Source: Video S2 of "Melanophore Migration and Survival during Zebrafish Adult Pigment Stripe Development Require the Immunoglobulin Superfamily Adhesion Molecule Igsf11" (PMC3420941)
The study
The authors work with seurat, a recessive mutation recovered in a chemical mutagenesis screen for genes affecting the adult pigment pattern. They examine pigment cells in living fish, in culture and in trunk explants.

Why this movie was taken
It follows one homozygous seurat fish through the larval-to-adult transformation; a sibling with the wild-type phenotype is shown in a companion movie. Fish were reared individually, briefly anaesthetised and imaged daily on a stereomicroscope, between about 14 and 28 days post-fertilization. Images were aligned and rescaled to control for growth, so apparent size does not report body growth. There is one panel and no fluorescent marker: colours are natural. Melanophores are black, xanthophores yellow-orange and iridophores iridescent. No clock or scale bar is printed. The file has 85 frames, more than daily imaging over two weeks would give, so some may be interpolated between real images (not stated).

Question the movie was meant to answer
In a homozygous seurat fish, how do the number, shape, position and persistence of individual melanophores change over this period, and what overall arrangement do they take?

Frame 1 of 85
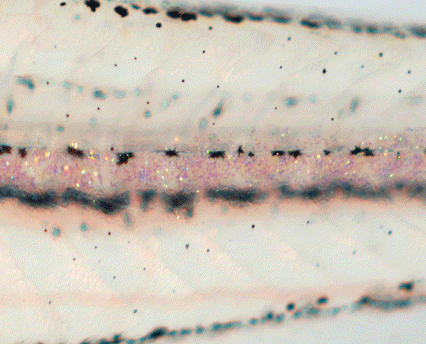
The system is the flank of a young zebrafish as it replaces its larval pigment pattern with the adult one. Three neural crest-derived cell types build it: black melanophores, yellow-orange xanthophores and reflective iridophores. From other work, adult melanophores arise largely from precursors associated with peripheral nerves. These cells spread over the myotomes, melanize and survive, and many move short distances into stripes beside an iridophore-rich interstripe near the horizontal myoseptum, guided by contacts among pigment cells. This fish is homozygous for seurat, so following individual cells asks which of these steps, namely appearance, movement, shape or survival, depends on the gene.

Now the flank still carries a mainly larval pattern. Heavy melanophores line the dorsal and ventral margins, and a broken row lies along the horizontal myoseptum. Just ventral to that row, iridophores already form a glittering band. The blurred dark band beneath it and the pale, smeared spots in the dorsal flank are probably deeper melanophores. Small, compact melanophores dot the myotomes dorsally and ventrally without stripe order; they are probably early adult cells, with either little melanin or melanosomes drawn to the centre. Xanthophores are barely detectable. A single time point cannot separate delayed, reduced or failing melanophore development.

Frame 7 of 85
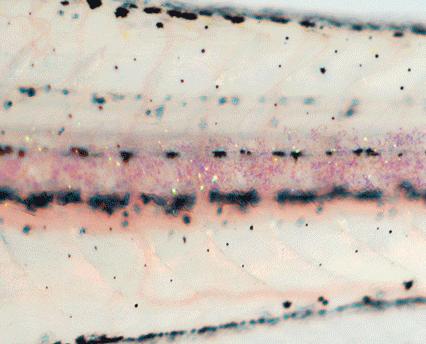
Over this short interval, roughly a day if the frames are evenly spaced, the flank's melanophores mostly hold their ground: the pattern is maintained rather than rebuilt. Nearly all the small melanophores on the dorsal and ventral myotomes can be matched to the same cells as before, with only slight position changes no larger than alignment error. They therefore persist, but they neither spread into broad, branched cells nor gather toward the myoseptum. A few extra specks are visible, for instance on the ventral myotomes, and could be newly melanizing cells; sharper focus may simply have revealed them.

The myoseptum row also stays in place, some of its cells looking slightly more compact, probably because melanosomes moved inward. The iridophore band persists, its shifting glints depending on lighting angle. The ventral dark band and the dorsal flank spots sharpen together, so their clearer outlines come from focus, which fits a deeper position. Any seurat defect in melanophore survival is not yet evident.

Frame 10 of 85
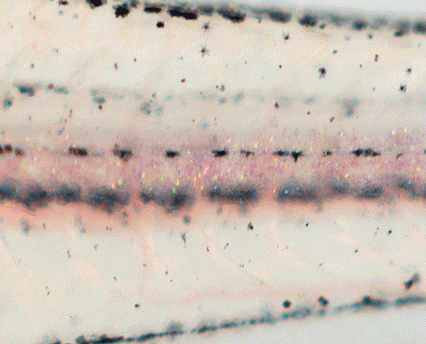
Several melanophores on the dorsal myotomes now show their arms. Cells that were compact dots have become small stars with thin processes radiating from a dark centre, most clearly just below the dorsal margin and toward the tail. The likeliest cause is melanosomes moving outward along microtubules into processes that were already there, since this takes minutes and varies with light, hormones and anaesthesia. New process growth between daily sessions is also possible. Either way, these cells can hold a branched shape, so the earlier dots were probably contracted pigment rather than a failure to spread. Many other cells, especially ventrally, stay punctate.

The paired specks beside many cells appear together across the flank, as expected if two daily images are being blended, so they are not evidence of division, migration or new melanophores. The myoseptum row and iridophore band persist, and the deep ventral band is only softened. No melanophore is clearly lost and no stripe is assembling.

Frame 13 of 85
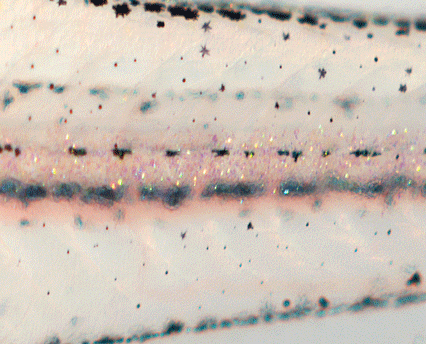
The melanophores keep their positions but differ from one another in how far their pigment is spread. The paired specks have resolved into single spots, so they were blended images of one cell. Most spots match a melanophore present at the last clear image about a day before, but several small ones around and just below the deep dorsal row have no such partner and simply firm up in place, so new cells are probably melanizing there. The few dorsal stars now have crisp, separate arms, while most other cells, particularly ventrally, remain pinpoints in the same image.

All these cells experience much the same light, anaesthetic and circulating hormones, so a fish-wide signal alone is unlikely to explain the difference. The pinpoint cells may be less mature, poorly branched or more prone to draw melanosomes inward. This tempers my earlier view that the dots were probably just contracted pigment.

The myoseptum row holds its spacing, and no melanophore is moving consistently toward it. Iridophores glint more, which lighting or focus could explain. A few faint, deep spots below the ventral band have dimmed, too blurred to count as deaths.

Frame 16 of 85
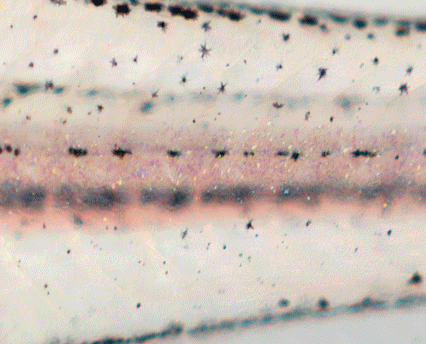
More of the dorsal melanophores now carry their pigment out into arms. Several pinpoints from the last note, scattered between the dorsal margin and the deep dorsal row, have become small stars at the same sites, and the compact cell just under the margin has grown spiky edges. The likeliest cause is outward transport of melanosomes, though a day of process growth would look similar. At least some pinpoint cells were therefore branched, or able to branch soon after, so my last note gave too much weight to a lasting difference between cells. Ventrally, one or two cells show short arms while most remain dots, so the response is still uneven.

Position has not changed with shape: the stars stay where their dots were, and the myoseptum row keeps its spacing. Doubled specks are back, again suggesting blended images, so faint ventral dots cannot be scored as births or deaths. The iridophore band persists with weaker glints while the deep ventral band blurs, which fits altered focus or lighting.

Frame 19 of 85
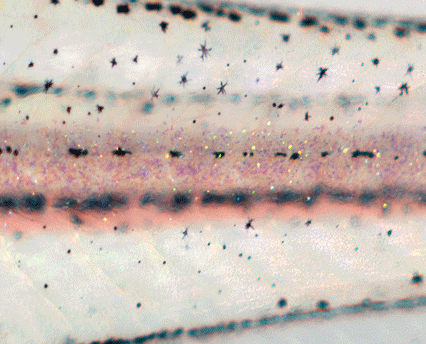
The dorsal melanophores are spreading pigment further while holding position. Below the dorsal margin, several small stars now have longer, crisper arms, and the cell beside the head-end of the deep dorsal row has become dark and spiky. Sharper focus exaggerates this, but neighbouring cells remain round dots in the same plane, so the difference is at least partly cellular: melanosome dispersal or process growth. Most ventral melanophores remain dots.

A few tiny dorsal specks, faint last time, are now firm and probably report newly melanizing cells. Just above the iridophore band, a stretch of the myoseptum row reads as two separate pigment clumps. It already did so in the first days, so two abutting cells or uneven melanosome packing is likelier than early fragmentation.

Paired ventral specks have again become single, fitting blended images rather than deaths. Clear images recur every six frames, which would be one per day; the partial changes in my last note were therefore a blend toward this image, not separate slow steps. No stripe is assembling.

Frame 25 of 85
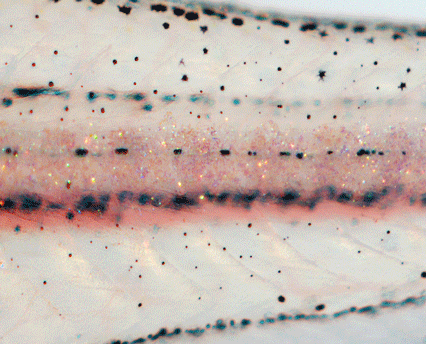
Melanophores across the flank have drawn their pigment inward, in about a day by my earlier estimate. Most of the crisp dorsal stars are now smooth round dots at the same sites, the few branched ventral cells have contracted too, and the myoseptum row has tightened into blunt bars. Sharper focus cannot hide arms, so this is most likely melanosome aggregation along microtubules, probably under a fish-wide signal such as light or stress. The arms' reversibility weakens process growth as their main cause. Two dorsal cells toward the tail keep short arms, so responsiveness differs between cells.

The iridophores are spreading. At the start their speckle lay almost wholly ventral to the myoseptum row; it now also covers a broad strip dorsal to it, in patches spaced roughly like the myotomes. Lighting changes their glint, but not where the speckle lies.

Melanophore positions hold, with no convergence into stripes. One dark spot now sits just above the deep ventral band near the head end, and several extra ventral specks could be newly melanizing cells, though better focus may reveal some. Toward the tail, one myoseptum bar has become a clump with trailing beads: uneven aggregation or early fragmentation, undecided until it shrinks or recovers.

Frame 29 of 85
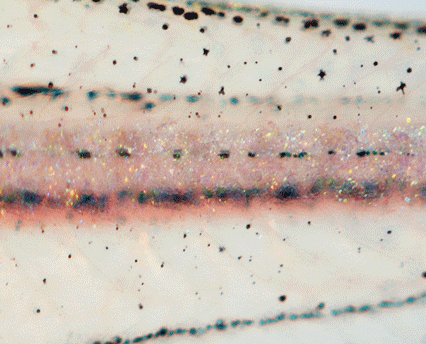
A subset of dorsal melanophores is dispersing pigment again, while most melanophores stay contracted at their sites. The branched cell toward the tail now has a long process, a dot just above the deep dorsal row has become spiky, and one ventral cell has frayed edges. Melanosomes re-entering existing arms would explain this reversal, though the long process may also include growth. Since neighbours remain round, the cells probably differ in branching or responsiveness. Paired specks suggest another blend, so these shapes may be only partway to the next day's image.

On the lower ventral myotomes near the head end, a dark spot now stands where none was evident, possibly a newly melanizing cell. The spot noted above the deep ventral band is no longer distinct among the iridophore glints; masking is as plausible as loss. Stronger glints over that band toward the tail could mean iridophore spread or changed lighting. The beaded myoseptum clump has neither shrunk nor recovered, so fragmentation gains no support. No stripe is assembling.

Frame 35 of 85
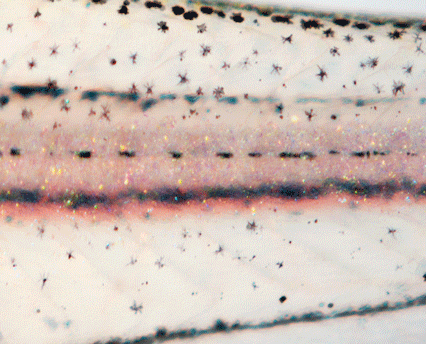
Melanophores all over the flank have dispersed their pigment in the opposite direction to the earlier contraction. Nearly every dorsal dot is now a thin-armed star at its own site, and many ventral dots have opened too. A shift this widespread probably reflects a change in hormone, light or stress state, with melanosomes travelling outward along microtubules; some process growth since the last dispersed image is possible. The ventral response corrects my suggestion that these pinpoint cells might be immature or poorly branched: many had arms that were simply empty of pigment.

A few cells remain round, including one dorsal cell toward the head and a large one above the ventral margin. The paired clumps just above the iridophore band have nearly rejoined into a bar, as two abutting cells or one unevenly packed cell would when pigment disperses; fragments would not be expected to rejoin. The deep ventral band is also more continuous, probably by dispersal.

The dark low ventral spot near the head end is fading without showing arms. The blend of two daily images sets the pace of that fade, so it was not seen to shrink, but it is a candidate for loss. Melanophores remain scattered, with no movement into stripes.

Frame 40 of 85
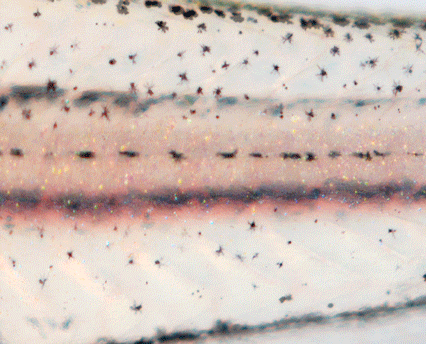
The dorsal and ventral melanophores begin pulling pigment inward again while staying at their sites. Most shapes hold at first, then several stars shorten their arms and gain darker centres, most clearly on the mid-ventral myotomes, where two thin stars are now dots with short spikes. Melanosome aggregation is the simplest explanation. Because the change comes late and the large round ventral cell is now doubled, this looks like a blend into the next day's image and may show only part of the contraction.

The myoseptum melanophores respond differently: some bars look longer and more pointed. The two clumps that had nearly rejoined are apart again, which fits two abutting cells best.

The fading low ventral spot is no longer detectable, so it went within about a day of standing out clearly. That strengthens it as a candidate for loss, though no debris shows death. Tiny new dorsal specks may be newly melanizing cells. The deep dorsal row's fading fits blending, and no stripe is assembling.

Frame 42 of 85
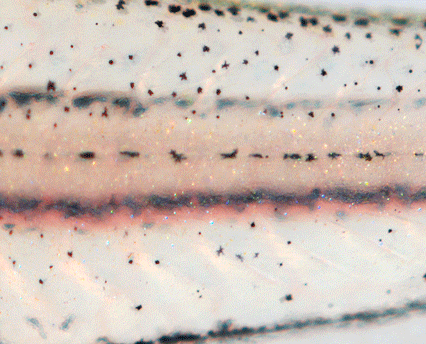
Melanophores on the dorsal and ventral myotomes have now drawn their pigment almost fully inward, completing the contraction that was only partial before. Dorsal stars have become smooth or slightly knobbed dots at the same sites, most likely by melanosome aggregation along microtubules. The intermediate shapes probably come from blending two daily images, so they do not give the rate of contraction.

The response remains uneven: three neighbouring mid-ventral cells and a few dorsal ones keep their arms. The myoseptum melanophores stay elongated and pointed, whereas in the earlier contraction they tightened with the rest. They may respond differently to the signal, or receive less of it.

The doubled ventral cell is single again, so it had neither divided nor fragmented. Toward the tail, a round spot just above the ventral margin is almost gone. Its smooth fade is only the blend, so it disappeared at some point between two daily images. It is a possible loss, but contraction or a deeper focal position could also explain this. No melanophore has moved toward a stripe.

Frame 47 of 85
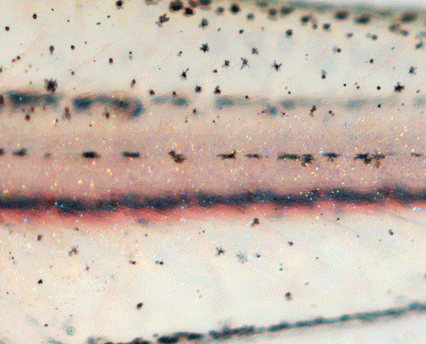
Dorsal melanophores are sending pigment back into their arms, but only in some cells. Shapes hold at first, then several dots midway along the dorsal myotomes become thin-armed stars at the same sites, while two stars farther toward the tail shrink. On the mid-ventral myotomes, one cell spreads into a pale, wide star beside a neighbour that stays compact. These opposite responses point to local differences in hormone or nerve input, or in each cell's sensitivity. The late change again looks like a daily blend.

Toward the tail, two myoseptum clumps gain ventral extensions, either dispersing arms or overlapping daily images.

The fading spot above the ventral margin is now undetectable, a stronger candidate for loss, although the brighter background could hide faint pigment and no debris is visible. Iridophore glints are denser around the myoseptum and upper ventral myotomes, perhaps from more reflective cells, perhaps from lighting. The melanophores remain sparse, with no stripe forming.

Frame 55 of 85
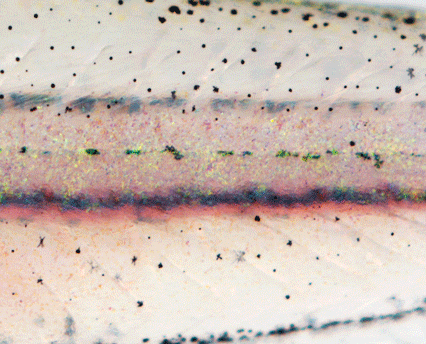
Most dorsal melanophores have contracted again, this time almost to smooth beads at their existing sites. Even the large star beside the head end of the deep dorsal row is now a small round dot, again fitting melanosome aggregation. Shapes hold, then change late, so this is probably another daily blend and gives no contraction rate. Two dorsal cells near the tail keep arms, and two ventral cells toward the head open while a neighbour closes, so control remains partly local.

Around the myoseptum, iridophores now appear as a dense, fine reflective mosaic on both sides of the row, with flecks crossing the melanophore bars, suggesting that some lie superficial to them. Further iridophore expansion is possible, but sharper superficial focus and changed lighting probably contribute. Matt orange flecks have also become evident on the ventral myotomes toward the head; they are probably xanthophores gaining pigment, though warmer lighting could exaggerate them.

A compact melanophore now sits just dorsal to the myoseptum row toward the tail, where none was evident; it may have newly melanized or moved in. A new pale, branched ventral cell may be lightly melanized. Neither makes a stripe.

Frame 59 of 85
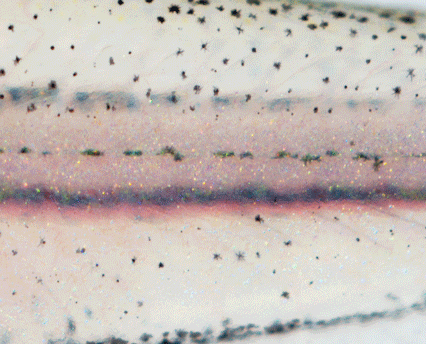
Dorsal melanophores are dispersing pigment again: many beads have become dark-centred stars at the same sites, again consistent with outward melanosome transport. A few head-end cells remain round. Near the ventral head end, the response partly reverses, with two pale, spread cells replaced by small dark dots at nearly the same positions. If these are the same cells, my "lightly melanized" interpretation is weaker, because dispersed pigment alone could make them look pale. Faint doubles grow gradually beside older spots, so this is another daily blend and gives no speed.

The compact melanophore just dorsal to the myoseptum row fades to a faint speck. It is now a candidate for loss soon after appearing, although contraction or the blend could contribute. A low ventral cell near the head end also pales, but a new dot nearby could be the same cell displaced.

The iridophore mosaic thins to scattered glints while new flecks appear over the ventral myotomes, which favours lighting or focus over lasting expansion. No stripe is assembling.

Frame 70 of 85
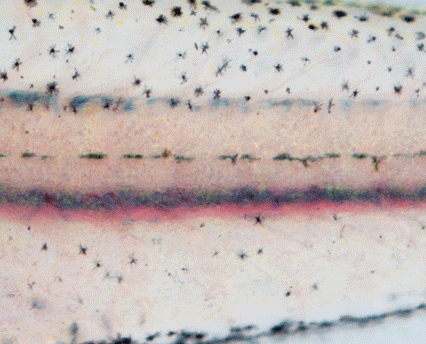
Dorsal melanophores keep dispersing pigment, in two steps that look like two daily images. The first opens many mid-flank cells; the second turns the remaining round head-end dots, and two dots below the deep dorsal row toward the tail, into branched cells. Even these long-compact cells therefore have or can make arms, so outward melanosome transport remains the simplest explanation. Cells just ventral to the deep dorsal row also sit slightly nearer to it than before, a small shift that could be migration.

Ventrally, some dots open too, but persistence looks poorer. A compact mid-ventral melanophore present since the first days is gone, and a string of tiny pigment specks lies around its site. Dying melanophores in another pattern mutant leave melanin-containing fragments and extrusion bodies (PMC2776513), so fragmentation is the likeliest reading, although the break-up itself falls between daily images. Another cell toward the tail is fading out. The compact cell dorsal to the myoseptum toward the tail has vanished, strengthening it as a loss, while a similar one near the head end appeared and is already fading.

The myoseptum cells' ventral branches persist across days, so they are real processes rather than overlapping images, as I had left open. Fading iridophore glints again fit lighting. Melanophores remain scattered, without stripes.

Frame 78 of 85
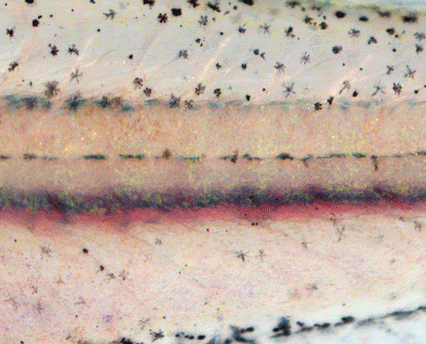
Dorsal melanophores are redistributing pigment in opposite directions, mostly in place. They keep their stars at first, then, in what looks like the next day's blended image, several near the deep dorsal row broaden into blunt-armed, lobed cells. Others tailward become thin, pale stars, while one toward the head contracts to a dot. Melanosome transport can explain most of this. Two small tailward dots become a wide star and a larger lobed cell, so at least some specks are living melanophores, perhaps gaining melanin or arms.

Dorsal persistence now fails too: two mid-flank stars followed since the early days are gone from their sites, and a dark clump with small beads stands near one of them, probably a cell breaking up. Ventrally, a compact low cell fades early. A long-followed spiky cell just below the deep ventral band spreads, then is replaced by two tiny dots: probable fragmentation, though contraction with uneven packing remains possible.

The cells that stood just ventral to the deep dorsal row have edged dorsally over several days and now lie level with it in a loose line, leaving the zone down to the myoseptum row almost free of melanophores. Orange flecks in that zone show even when reflections are nearly absent, so they are probably xanthophores. The line is too sparse to be an adult stripe.

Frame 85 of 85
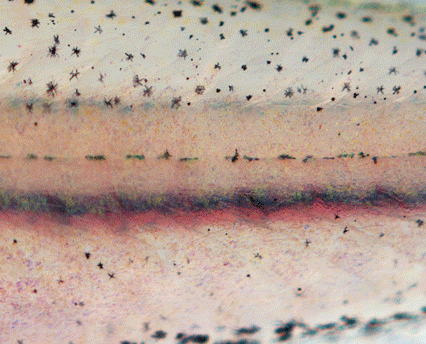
The dorsal melanophores end the movie with a regional split: head-end cells hold or extend crisp arms, with one former dot now a star, while many mid-flank and tailward stars contract at the same sites. Melanosome transport remains the simplest explanation, and the gradual change again looks like one daily blend. Where the beaded mid-flank clump stood, a trail of tiny pigment specks is scattered, most simply the fragments of that melanophore. Other tiny dorsal specks could be further fragments or newly melanizing cells. Most ventral pale stars give way to dots. The paired dots below the deep ventral band vanish, so that cell has probably fragmented and been cleared, although displacement is possible.

The myoseptum row narrows to well-separated bars, with its tailward ventral branch shortened. The orange flecks look finer and duller, but they remain while the iridophore glints almost disappear, which supports xanthophores.

Over the whole series, many dorsal melanophores persist, but some are lost late; ventral ones look sparser and less secure. A loose line lies along the deep dorsal row, yet neither side builds a filled adult stripe. This fits impaired organization and survival; attributing it to seurat needs the sibling comparison.

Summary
Adult pigment pattern depends on melanophores that differentiate, survive and move into stripes beside an iridophore-rich interstripe. The file holds fifteen clear images, one every six frames, with cross-fades between. Dates assume these are daily from 14 dpf.

At 14 dpf (frame 1), small melanophores dot the flank between larval rows. Above the deep dorsal row, countable cells rise from about 11 to about 31 by 23 dpf (frame 55), then stay near 22–26 until the last image, where fragment-like specks inflate the count. Ventral cells increase to about 18 dpf (frame 25), then turn over without further gain. New cells probably melanize from unpigmented precursors, which cannot be seen here.

Melanophores repeatedly change shape at their sites: armed at 17 and 20 dpf (frames 19, 37), rounded at 18, 21 and 23 dpf (frames 25, 43, 55), reopened by 26 dpf (frame 73). Melanosome transport explains this best. Iridophores spread dorsal to the myoseptum by 18–19 dpf, and probable xanthophores follow. The myoseptum row thins but persists.

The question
Arrangement is clearest: melanophores form at most a loose line along the deep dorsal row and stay scattered elsewhere (frames 73–85). Shape alternates between dots and thin-armed stars, so a round cell is not necessarily dying. Most cells hold position, but those just ventral to the deep dorsal row shift dorsally by about a quarter of the distance between the myoseptum row and that row (frames 25–79). Persistence fails for some: ventral cells vanish (frames 31–37, 61–73, 73–85), one long-lived cell giving way to specks, and two dorsal stars go (frames 73–79), with a beaded clump and then specks near one. Melanin fragments mark dying melanophores in another mutant (PMC2776513), but daily images miss the event. The companion sibling builds dense stripes on both sides of the interstripe, from melanophores whose visible pigment typically covers about three times the area. That supports a seurat defect in spreading, organization and probably survival, though it is one fish of each kind.

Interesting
First, neighbouring melanophores respond oppositely, and myoseptum cells stay elongated when others contract (frames 42–49). This could mean local nerve input or different receptor sensitivity. I am fairly confident of the heterogeneity, not its cause. Imaging every minute during epinephrine washes, with and without nerve block, would test it.

Second, dorsal number rises without a filled stripe. New cells may be balanced by deaths, or many dorsal cells may belong to developing scales rather than stripes, as small dorsal melanophores often do (PMC3667786). Confidence is moderate. Lineage labels plus cell-death markers in mutants and siblings would separate supply, fate and loss.

Third, the dorsal shift beside the spreading iridophores may be slow migration or displacement; iridophores are thought to exclude melanophores at very short range (PMC3667786). The shift is fairly secure, because a star just above the row kept its distance from the myoseptum, but its cause is a guess. Locally ablating iridophores in seurat fish and tracking these cells would test it.

